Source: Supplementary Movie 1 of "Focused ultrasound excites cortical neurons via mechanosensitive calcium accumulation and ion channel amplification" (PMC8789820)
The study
The authors grow primary cortical neurons from embryonic day 18 C57BL/6J mice on a thin, acoustically transparent Mylar film above a water tank, apply focused ultrasound from below with an angled transducer, and image the cells to study whether and how ultrasound affects neurons.

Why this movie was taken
It belongs to the basic description of the preparation, with no drug or channel manipulation mentioned. Neurons express the calcium sensor GCaMP6f from a synapsin promoter (AAV1; greyscale here, brighter when calcium rises). Single panel, widefield epifluorescence, 10x objective. Ultrasound at 15 W/cm2 was applied for 500 ms, twice, 20 s apart; in the paper's general methods the frequency is 300 kHz, continuous wave, and the neurons are used 12–14 days after seeding. The movie is described as real time; calcium imaging was generally recorded at 100 Hz, but many frames in this file are repeats. The frames shown have no clock, scale bar or stimulus mark, so the pulse times within the file are not known.

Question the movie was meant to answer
Does the GCaMP6f signal of the neurons change around the ultrasound pulses, and if so, in which cells, when and for how long?

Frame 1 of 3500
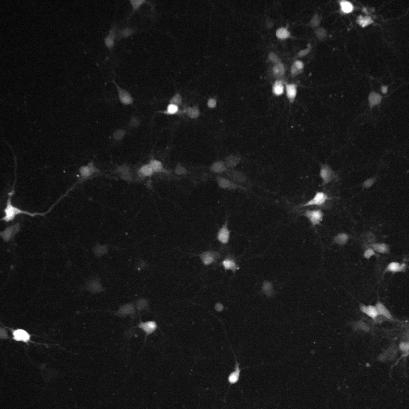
These are cortical neurons, presumably about two weeks in culture, lying as single cells and small clusters joined by a mesh of axons and dendrites. GCaMP6f, driven by the synapsin promoter, marks the transduced neurons; glia, unlabelled neurons and most thin neurites stay dark. By this age such cultures usually have working synapses and often fire in spontaneous network bursts. At rest a neuron holds cytosolic calcium near 100 nM by pumping it out or into stores. Spikes open voltage-gated calcium channels, and GCaMP6f then brightens within tens to hundreds of milliseconds and fades over about a second or less, longer after a burst. The experiment asks whether ultrasound pushing on these cells and their film raises calcium, either by direct entry through the membrane or by making neurons fire and recruit their partners.

The network is not in a burst, because most neurites are dark, many somata are dim and only a few neurons show a labelled process, such as the long, curving neurite running from one bright cell toward a neighbouring cluster. Whether it is at rest cannot be told: the very bright somata may hold much sensor, be firing, or still be clearing calcium from earlier activity. Those near saturation could also hide a further rise, so the dim cells should report most clearly.

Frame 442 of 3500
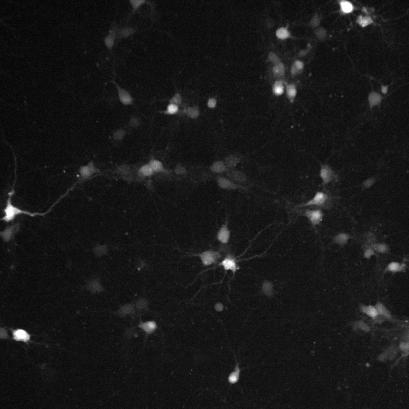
One neuron in the small central cluster has raised its calcium throughout the cell, while more than half of the other somata are losing theirs. The rise starts near frame 265; its dendrites, nearly invisible at first, show faintly by frame 295 and then stand out as a branching tree around a brighter soma. They have not grown: GCaMP6f is now reporting calcium in branches already there. The likely cause is a train of spikes that spread back into the dendrites and opened voltage-gated calcium channels, with calcium building up faster than pumps clear it. The neuron beside it brightens by about a quarter over the same time, which could be synaptic coupling or partly its neighbour's glow.

With the pulse times unknown, such a gradual, nearly single-cell rise looks more like spontaneous firing than a field-wide ultrasound response, though it cannot exclude one sensitive cell. The neuron at the left edge also shows small repeated rises about once a second in its ascending process, a rhythm of its own. Elsewhere many bright somata dim by a fifth to a third, including one of the bright upper pair, so the culture was probably still clearing calcium from earlier activity in frame 1. A few small round somata stay level, so bleaching is a minor part of that fall.

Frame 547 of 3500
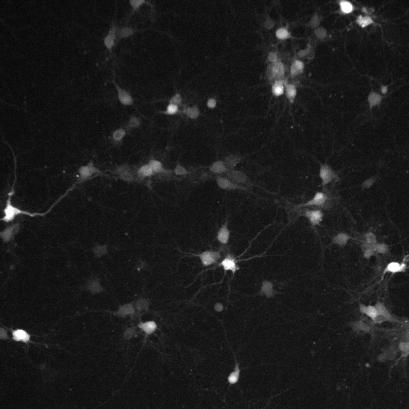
The neurons begin responding to the first ultrasound pulse: calcium rises in many of them almost together, late in the pulse. The movie's own stimulus label is present at frames 493–541, about half a second if the file runs at 100 frames per second. The central neuron had brightened well before it. The neuron near the right edge also starts too early, near frame 475–481, and its dendrites then fill through 529, so its rise is probably spontaneous and only coincides with the pulse.

The shared rise begins around frames 517–530, roughly 0.3 seconds after the label appears. By 547 about 30 of 51 measurable somata have gained more than a tenth, among them the upper-right cluster with fine processes below it, the dim cells beside the right-edge neuron and the upper-left cells. One upper-left soma lights at its rim, as expected when calcium enters the cytoplasm before the nucleus fills. Several cells change little; the brightest could hide a rise.

The delay of some 0.3 seconds is longer than the sensor's own rise should need, so calcium or excitation probably has to build up first, either through mechanically opened channels or through firing and synaptic recruitment. The field shows no measurable displacement and unresponsive cells stay equally sharp, which argues against a focus shift, but one pulse cannot exclude a coincident spontaneous burst.

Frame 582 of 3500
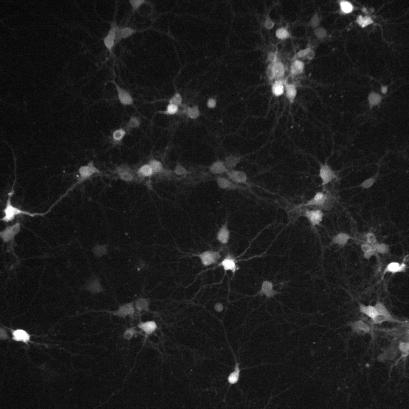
The calcium response keeps spreading after the pulse label has gone, and it now fills much of the neurite network. Fine processes below the upper-right cluster, around the upper-left neurons and across the lower field emerge progressively. A dim neuron at the right and one right of the central pair reveal their own dendrites, and a dim soma in the middle chain brightens. The upper-left ring sharpens and several other somata now show dark centres, so cytoplasmic calcium is rising ahead of any nuclear signal.

If the label spans the full 500 ms, the file runs near 100 frames per second and this interval lasts about a third of a second. That is longer than sensor lag alone would readily explain, so firing or calcium entry probably continues without sound, perhaps through recurrent excitation or slow amplifying channels. Widely separated cells rise together rather than in a travelling front, but shared synaptic drive and direct activation both remain possible. A few small, round, process-poor somata scarcely change and may be poorly excitable.

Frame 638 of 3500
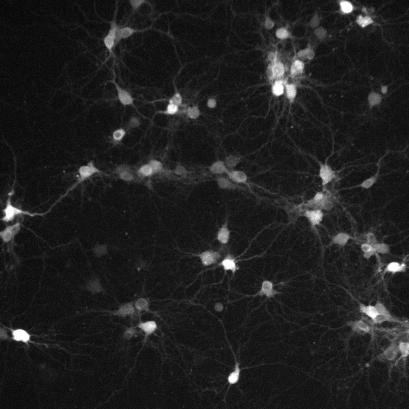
The network keeps loading calcium in one smooth, field-wide rise that continues after the ultrasound label has gone. Between frames 582 and 638 the fine processes around the upper-left neurons, below the upper-right cluster and across the lower right strengthen together. The neuron right of the central trio fills steadily and its radiating dendrites stand out. There is no pause and no second wave: the rise already runs at about half its earlier rate by the end, as loading approaches a plateau. The upper neuron of the central trio is a late joiner, starting only near 613.

If the file runs near 100 frames per second, loading has now outlasted the label by about a second. Repetitive firing, continuing entry through slow amplifying channels, or release from stores could all sustain it; asynchronous synaptic drive fits too, whereas one synchronous volley should have produced a step. Sharp rims around darker nuclei, as in the neuron right of the trio, support continuing cytoplasmic entry. Meanwhile two dim somata, one beside the ring cell and one beneath the bright lower-left neuron, already darken, so clearance outpaces entry in some cells.

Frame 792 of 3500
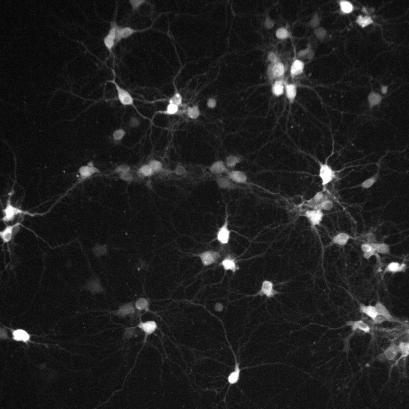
The network moves from a shared rise into a longer phase in which neurons diverge: some keep loading calcium while others recover. The neuron above the central pair brightens steeply until about frame 715, and the large neuron right of centre fills its soma and thick dendrites. An upper-left soma, one at the left edge and the neuron right of the central trio also rise, and one middle-chain soma joins only after about 640, doubling its signal by 697. Meanwhile, the ring-like cell dims, and the haze of fine processes around the upper-right cluster thins. At about 100 frames per second this is over two seconds after the label went, so sustained or repeated firing is probably outpacing calcium clearance in the rising cells; slow NMDA-receptor current or store release could contribute. Thin neurites, with high surface-to-volume ratios, probably clear calcium faster than large somata.

The ring cell becomes an even disc as its rim falls faster than its centre, so its dark centre probably reflected low or lagging nuclear calcium more than sensor exclusion.

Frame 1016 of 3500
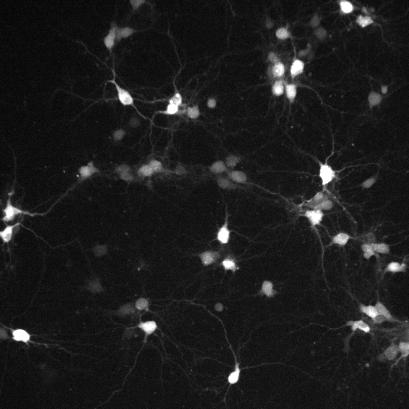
The network is mostly recovering: calcium falls steadily in fine neurites and many somata, with no new synchronous step. Thin processes around the upper-right cluster, upper-left neurons and lower right fade first, while thicker proximal dendrites and bright somata hold their signal, supporting faster clearance where surface is large relative to volume. The neuron right of the central trio loses its radiating dendrites and its soma dims to an even disc.

At about 100 frames per second the decline takes over two seconds, slower than GCaMP6f usually decays after a single spike. Pumps and sodium–calcium exchange are probably working through a large load, with mitochondria releasing some calcium back or scattered firing continuing. Scattered firing is visible in at least one cell: an upper-right soma that had begun to dim reloads between about frames 811 and 883 while most of its neighbours do not.

A few cells lag. The large right-hand neuron stays very bright and is saturated, and the upper-left soma and lower left-edge neuron brighten as their darker centres fill. Calcium may be reaching their nuclei late, although continued firing could also do this.

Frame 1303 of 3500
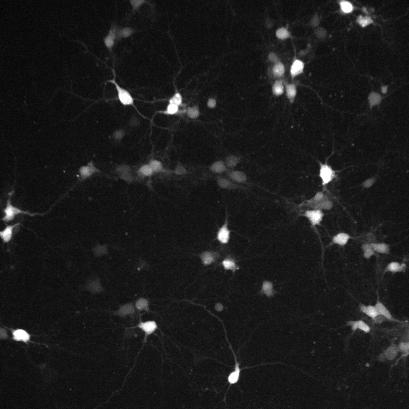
The network keeps returning toward rest, with no new burst: calcium falls in neurites and in about half of the somata, the middle chain included. The large right-hand neuron loses its long distal dendrites first, keeping only short stumps beside a saturated soma. Back-propagating spikes would be expected to keep refilling those branches, so sustained firing now seems less likely there than slow clearance from a bulky soma, and perhaps its nucleus, with saturation hiding part of the fall. Most somata in the upper-right cluster and the upper-left pair also dim, and thin processes at the left edge disappear.

The decline is not silent. A dim lower-left neuron reloads near frames 1057–1111, a middle-chain neuron near 1100 and another near 1237, each alone, so individual cells probably fire without recruiting the rest. The bright upper-left neuron and the lowest neuron still show proximal processes, through residual calcium or continued firing. At about 100 frames per second, nearly eight seconds have passed since the label went, so the response outlasts the pulse but is largely reversible in most fine processes. Small somata that never responded stay level, so bleaching explains little of the fall.

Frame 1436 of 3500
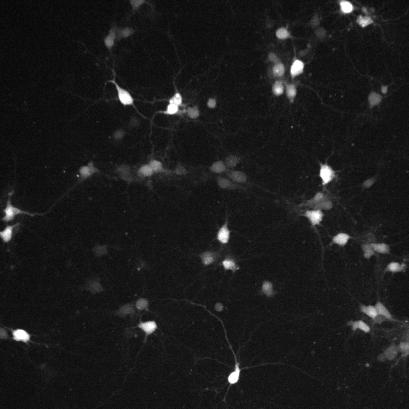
The network continues its slow recovery, with no new burst and no clear fresh recruitment of cells. Calcium falls in the last loaded processes: the long descending dendrites of the bright neuron in the lower-left cluster fade to short stumps, and the neurites around the upper-left neuron and the large right-hand neuron thin further. Somata are still clearing as well, about a quarter of them losing more than a tenth of their signal at a rate only slightly below that of the previous few seconds, so recovery has not yet levelled off. At about 100 frames per second this is only 1.3 seconds, roughly nine seconds after the label went.

The lowest neuron is an exception. Its long curving neurite is about twice as bright as before the pulse and its soma remains at the ceiling, so this cell still carries a prolonged calcium load, probably from continued firing or unusually slow clearance. Other somata that stay bright may be near their own baseline, although saturation prevents a firm reading. If the pulses are 20 seconds apart, the second is still about ten seconds away, which leaves time for further recovery before the test is repeated.

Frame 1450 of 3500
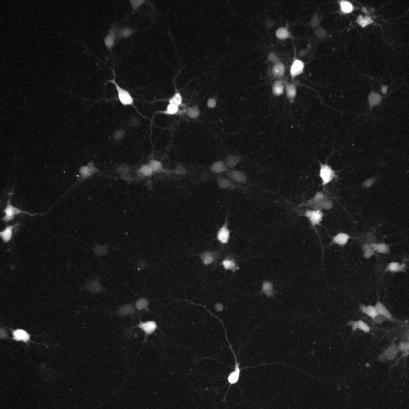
The network stays in its quiet, slow-recovery state, with no soma or dendritic tree clearly gaining or losing calcium. The dim middle-chain neurons, the upper-right cluster and the large right-hand neuron all hold their level, and slight differences in how clearly the finest neurites show are no larger than frame-to-frame flicker.

At about 100 frames per second this interval is only 0.14 seconds, too short to follow slow clearance. During the steepest part of the response to the first pulse, however, the field gained about a tenth of its signal in a similar time, so a shared rise of that kind should have begun to show here. Its absence suggests that recurrent excitation is not currently re-igniting the network, although isolated spikes in dim neurites or near-saturated somata could still be missed. The steady signal in most somata probably combines resting sensor brightness with some slowly clearing calcium.

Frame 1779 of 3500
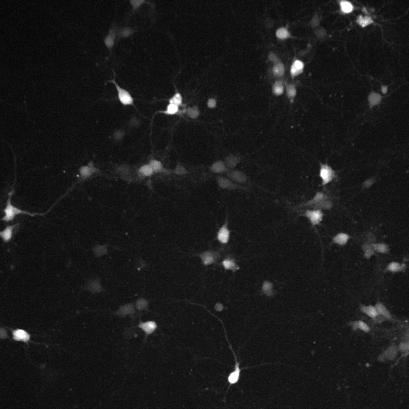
The network settles further toward rest, with no shared burst, while single neurons fire on their own. Over about 3.3 seconds at 100 frames per second, half of the somata lose more than a tenth of their signal, and calcium falls in the processes of the bright upper-left neuron, the central pair's ascending dendrite and the side branches of the lowest neuron. The brightest soma in the upper-right cluster dims too, revealing uneven brightness inside it, so saturation had probably hidden part of its slow recovery.

Against this trend, separate cells rise one at a time: a middle-chain neuron gains about a fifth near frames 1500–1525, a dim lower-left neuron nearly half by 1573, when its long lateral process lights up, and another chain neuron about a fifth near 1670. From about 1710 the left-edge neuron brightens in its soma, its ascending process and the long neurite toward the middle chain. These abrupt rises with slower falls suggest spontaneous spiking, perhaps with weak synaptic drive that fails to recruit the network; they are well above the noise and occur without any pulse label.

The lowest neuron's long neurite is still well above its level before the pulse but begins to weaken. The second pulse should be about seven seconds away.

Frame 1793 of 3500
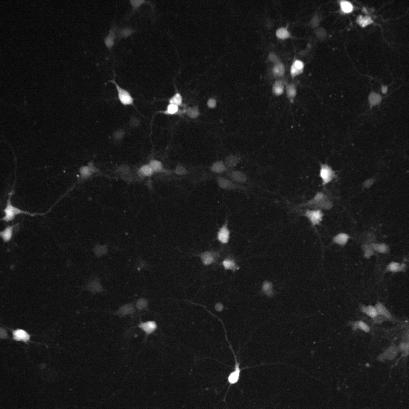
The network stays quiet, with no soma or dendritic tree clearly gaining or losing calcium. At about 100 frames per second this interval lasts only 0.14 seconds, too brief to follow the slow recovery but long enough for a shared rise as steep as the one after the first pulse to begin. The middle-chain somata, the central pair and the upper-right cluster all hold their level, so recurrent excitation is not visibly re-igniting the network.

The left-edge neuron holds the calcium it has gained over the last second in its soma, ascending process and long neurite, so it is probably still firing, again without drawing in the cells its neurite approaches. The dim lower-field neurons have fallen back since their own rises, and the fine neurites differ only by about the frame-to-frame flicker. With the second pulse still about seven seconds away, this stretch offers a useful comparison: no shared activity, only one or two independently active cells, although saturated somata and unlabelled cells could hide more.

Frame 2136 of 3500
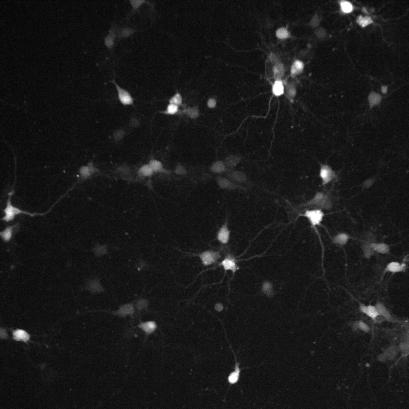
A subset of neurons becomes active again without the whole network joining, and since the second pulse should still be three to four seconds away, this is probably spontaneous firing. The lower neuron of the right-of-centre cluster starts near frame 1800, as calcium fills its soma and descending dendrite. A neuron in the upper-right cluster begins near 1939 and has a nearly saturated soma and long dendrites by about 2029, and the right-hand neuron of the lower central trio rises from about 1970 with its radiating dendrites showing again. The right-edge cells join last, in sequence: dim ones from about 1980, and the bright one abruptly near 2110, still climbing at 2136. The left-edge neuron meanwhile repeats small rises a little over a second apart.

At about 100 frames per second, recruitment takes some three seconds, far too slow for a single synaptic volley. Repeated firing with uneven, sparse synaptic drive, or simply independent firing, is more likely. Twenty of 51 somata lose calcium over the same time, middle-chain somata among those drifting down, and the lowest neuron's long neurite keeps fading, which argues against refocusing or a general gain in signal.

This raised baseline will complicate reading the second pulse, and shows that spontaneous activity can resemble part of the first response in single cells, though not in its breadth.

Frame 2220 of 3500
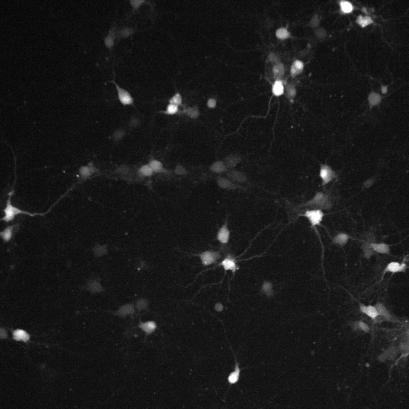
The spontaneous episode is passing its peak, with different neurons at different stages. The bright right-edge neuron is still loading at first: its soma and descending processes, and the neurites of the cluster below it, strengthen until about 2173–2192, and then begin to ease. The central trio's right-hand neuron gains only slightly in its soma, and the saturated soma of the active upper-right neuron can show no change.

Elsewhere, the fine branches of that upper-right neuron fade while its soma stays bright. As after the first pulse, thin processes clear first, so its firing has probably slowed or stopped. The right-edge neurons may share local synaptic input, or simply fire on their own schedule; opposite changes within one field argue against focus drift.

At about 100 frames per second this takes 0.84 seconds, leaving nearly three seconds before the expected second pulse, which will probably meet a partly loaded network.

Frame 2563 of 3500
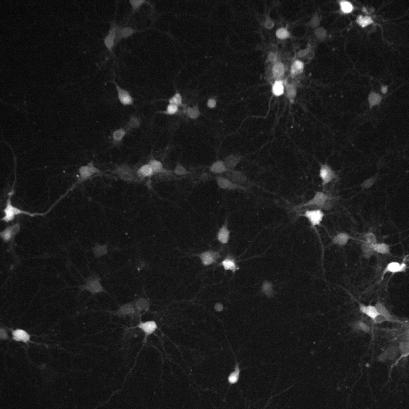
The second ultrasound pulse sets off another broad calcium response, again with some neurons active beforehand. From frame 2220, the network recovers as dendrites of the central trio and upper-right cluster fade. Near 2340 the right-edge neuron fires again and saturates, so it cannot report on the pulse. By 2449 the bright neuron in the lower-left cluster is already filling its dendrites, and a middle-chain soma rises near 2485, both before the label, so these rises probably began spontaneously.

The label spans about frames 2497–2539. At 2506 few other cells have changed; the shared rise starts near 2527, again about 0.3 seconds into the pulse. By 2563, with the label gone, about 30 of 51 somata have gained more than a tenth: fine processes around the upper-right cluster, middle-chain somata, the upper-left pair and dim lower-left neurons. The upper-left ring cell lights at its rim again, suggesting fresh cytoplasmic calcium entry ahead of its nucleus.

Outside the pulse responses, no more than about six of these somata had ever risen together within a second, so this recruitment is far broader than spontaneous activity. Its recurrence after 20 seconds with a similar delay makes coincidence unlikely, although direct sensitivity to sound and synaptic recruitment remain inseparable. The lowest neuron shows no clear rise yet, and in the central trio only the left-hand neuron gains a little, arguing against a general optical gain.

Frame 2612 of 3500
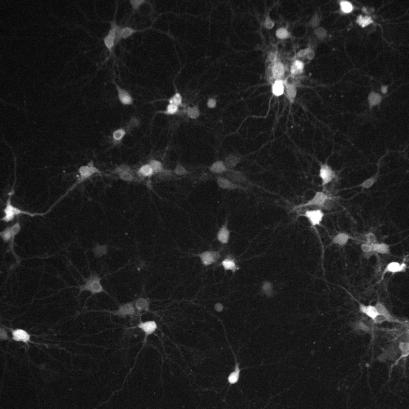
The second response keeps growing after the label has gone, as calcium spreads through far more of the neurite network. The growth is continuous: dendrites below the upper-right cluster strengthen steadily through 2612 while neurites emerge around the upper-left pair, left-edge cells and dim right-hand neuron. The upper-left ring cell brightens, and a middle-chain soma and a dim lower-left neuron also develop darker centres, consistent with fresh cytoplasmic entry ahead of the nucleus.

At about 100 frames per second, loading here has outlasted the label by 0.7 seconds and follows much the same smooth course as the first response. A gradual build-up that repeats suits continued calcium entry through slow channels, or repetitive firing with or without synaptic drive, better than a single synchronous volley.

The lowest neuron's soma rises and its long neurite faintly reappears, so its lack of response at 2563 was only a delay. In the central trio the left-hand neuron keeps rising, but its two partners do not, and the right-hand one's dendrites fade. The dim neuron beside the trio, a strong responder last time, stays an even disc, and so does one middle-chain soma that had filled after the first pulse. The responding set may therefore depend partly on recent activity.

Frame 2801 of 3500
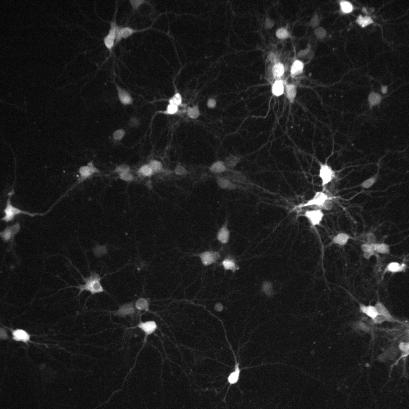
The network passes from its shared second response into a divergent phase: some neurons keep loading calcium while others already recover. In the right-of-centre cluster, the middle neuron fills its soma and thick dendrites gradually until about frame 2738, its upper neighbour fills too, and both then hold. The lowest neuron and the upper-left neurons also gain signal in somata and branches, while a dim lower-left neuron brightens throughout and its dark centre fills, so calcium is still entering it and has reached its nucleus. Meanwhile the ring cell fades to an even disc, and the left-edge neurons lose their thin processes.

At about 100 frames per second this reaches over two seconds after the label went. The ring cell recovered early and the upper right-of-centre neuron loaded late after the first pulse too, so each cell's time course may reflect its own excitability, clearance and inputs. The repeat is not exact, however: the middle right-of-centre neuron and the dim lower-left neuron did not respond to the first pulse at all, and in the central trio only the left-hand neuron rises this time. Repetitive firing probably sustains the late risers, perhaps with slow NMDA-receptor current.

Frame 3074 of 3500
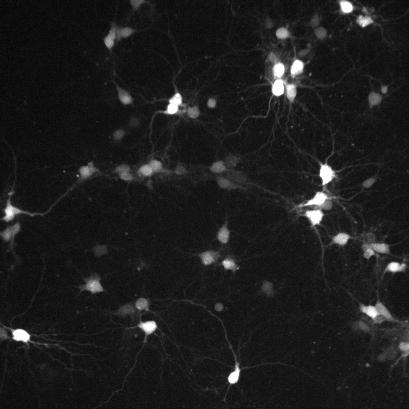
Most of the network is recovering from the second response with no new shared burst, while two neurons at the left edge load calcium late. The lower one fires in bouts: its fan of dendrites strengthens from about frame 2815 to 2887, eases, then strengthens again by 3050, when a long ascending process is visible. The other, just below the left-edge neuron with the long neurite, doubles its signal between about 2850 and 2935, its curved process lighting up, and then fades. Both rises are probably renewed firing, either spontaneous or on remaining synaptic drive.

Elsewhere, thin neurites around the upper-left pair, the upper-right cluster and the right-of-centre cluster fade, while bright somata and thick dendrites hold. At about 100 frames per second this reaches five seconds after the label went, close to when the first response was similarly fading, so fine-process clearance takes a comparable time after both pulses.

The dim lower-left neuron peaks near 2870, then loses its radiating dendrites and becomes an even soma whose edge falls faster than its centre. Cytoplasmic calcium is probably falling while nuclear calcium lags, which suggests that entry there has slowed or stopped. The late risers alongside these fading cells argue against a field-wide optical change.

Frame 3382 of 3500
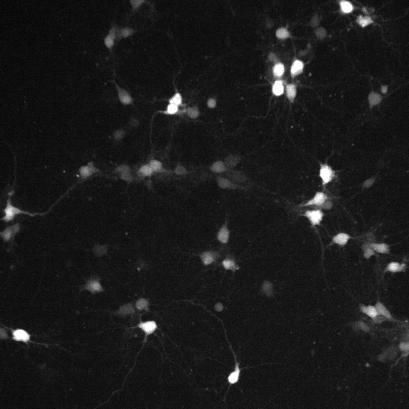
The network is now well into recovery from the second pulse, with calcium falling in nearly every fine process and no new burst. The late riser at the lower left edge joins this decline: its dendritic fan is already weaker by frame 3177, and by 3382 it has only a short process left and has lost its ascending one. Its firing bout has therefore probably stopped, rather than seeding fresh network activity. The right-of-centre neurons also lose most distal dendrites. The middle soma there dims below apparent saturation, showing that even large somata are clearing calcium, while branches descending from the upper-right cluster fade more gradually.

At about 100 frames per second this reaches just over eight seconds after the label went, and the first response had recovered similarly by then. Even the left-edge neuron's thick neurite loses about a third of its signal, so part of its brightness was calcium rather than sensor alone. Two dim neurons, one lower-left and one in the middle chain, show small separate rises after about 3330, so sparse spontaneous firing is returning. Small somata that never responded hold their level and sharpness, which argues against defocus or much bleaching.

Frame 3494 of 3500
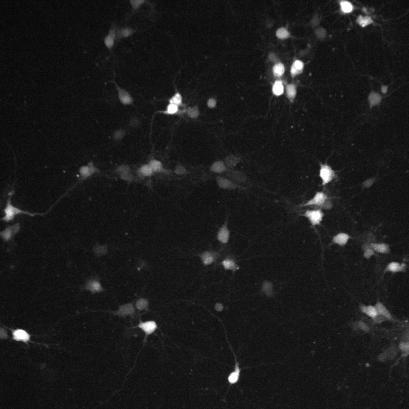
The network is still slowly clearing calcium as the movie ends, with no new shared burst. Over about 1.1 seconds at 100 frames per second, the branches below the upper-right cluster thin steadily, and one bright soma there dims below apparent saturation. The bright lower-left neuron's descending dendrites and the lowest neuron's long neurite also fade, while most other somata barely change.

One dim neuron beside that bright lower-left cell goes the other way: its soma brightens by about a fifth and a long lateral process emerges, probably through sparse spontaneous firing that does not recruit its neighbours. It has risen like this several times between the pulses as well. This opposite change argues against purely optical fading.

Both pulses were thus followed by broad calcium rises, in about 40 and 36 of 51 measurable somata, starting some 0.3 seconds after the label appeared, building smoothly for one to two seconds and clearing over roughly eight to ten. Ongoing spontaneous activity may shape which cells join, and without blockers the movie cannot separate direct ultrasound activation from synaptic recruitment.

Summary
These cultured cortical neurons hold resting calcium low. Spikes, and perhaps direct membrane entry, load calcium faster than pumps clear it, so GCaMP6f brightens and reveals dendrites already there. The stimulus labels (frames 493–541 and 2497–2539) fit half-second pulses 20 s apart at 100 frames per second. Before the first, many somata were clearing earlier calcium, one central neuron fired, and a right-edge neuron began about 0.15 s before the label. Calcium then rose across the field from about 0.3 s into the pulse, smoothly and without a step, reaching a plateau near 7 s. Some cells kept loading until about 8–10 s while others were already clearing. Fine neurites lost half their rise in about 3 s and larger somata in about 5 s, perhaps because of surface-to-volume ratio, although a few dim somata cleared as fast as neurites. Single cells fired alone during recovery, and a partial, probably spontaneous episode recruited several neurons in turn at about 17–22 s. The second pulse was followed by another broad, smooth rise that grew through 26–28 s and largely faded by 34 s. Several somata ended brighter than they began, so recovery was incomplete.

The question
Largely yes. In the first second or so after label onset, 39 of 51 measurable somata rose by more than a tenth at the first pulse and 35 at the second; in unlabelled stretches no more than six did so together. Compare frames 487 with 547–638, and 2506 with 2563–2612. Over two seconds 41 and 36 responded, 32 to both. Responders lie throughout the field, with no travelling front; a few small round somata never respond and near-saturated ones are unreadable. Responses build for one to two seconds and mostly clear over eight to ten. Frames 442, 475–487, 1800–2220 and 2340–2485 show activity without a pulse, and there are only two pulses and no sham. The movie cannot separate direct activation from synaptic recruitment. In cultured cortical neurons under a different, 1 MHz pulsed stimulus, blocking sodium channels or glutamate receptors strongly reduced the response (PMC11648612), but that need not hold here.

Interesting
1. The upper-left ring cell brightened at its rim before its centre after both pulses, and the rim then cleared faster. At rest its centre was not darker, so sensor exclusion alone does not explain the ring; nuclear calcium probably lags. Moderately sure, since dye work found no measurable delay at the nuclear envelope (PMC1950097). Confocal imaging with a nucleus-targeted sensor would test it.

2. The responding set changed. The neuron right of the central trio and a middle-chain soma filled only after the first pulse (frame 792), whereas a dim lower-left neuron and the middle right-of-centre neuron filled only after the second (2801). Recent firing or synaptic state may set responsiveness. The difference is clear, its cause a guess; more pulses with longer rests, sham trials and patch recording would test it.

3. Cells responding to both pulses kept nearly the same order: time to a fifth of the rise, about half a second from label onset, correlated between pulses (r about 0.8 at 25 somata and neurites). Each cell may have its own calcium build-up or threshold, or a fixed place in the circuit. The repeat is clear for two pulses only. Blocking glutamate receptors, then sodium channels, would show whether the delay and order survive.

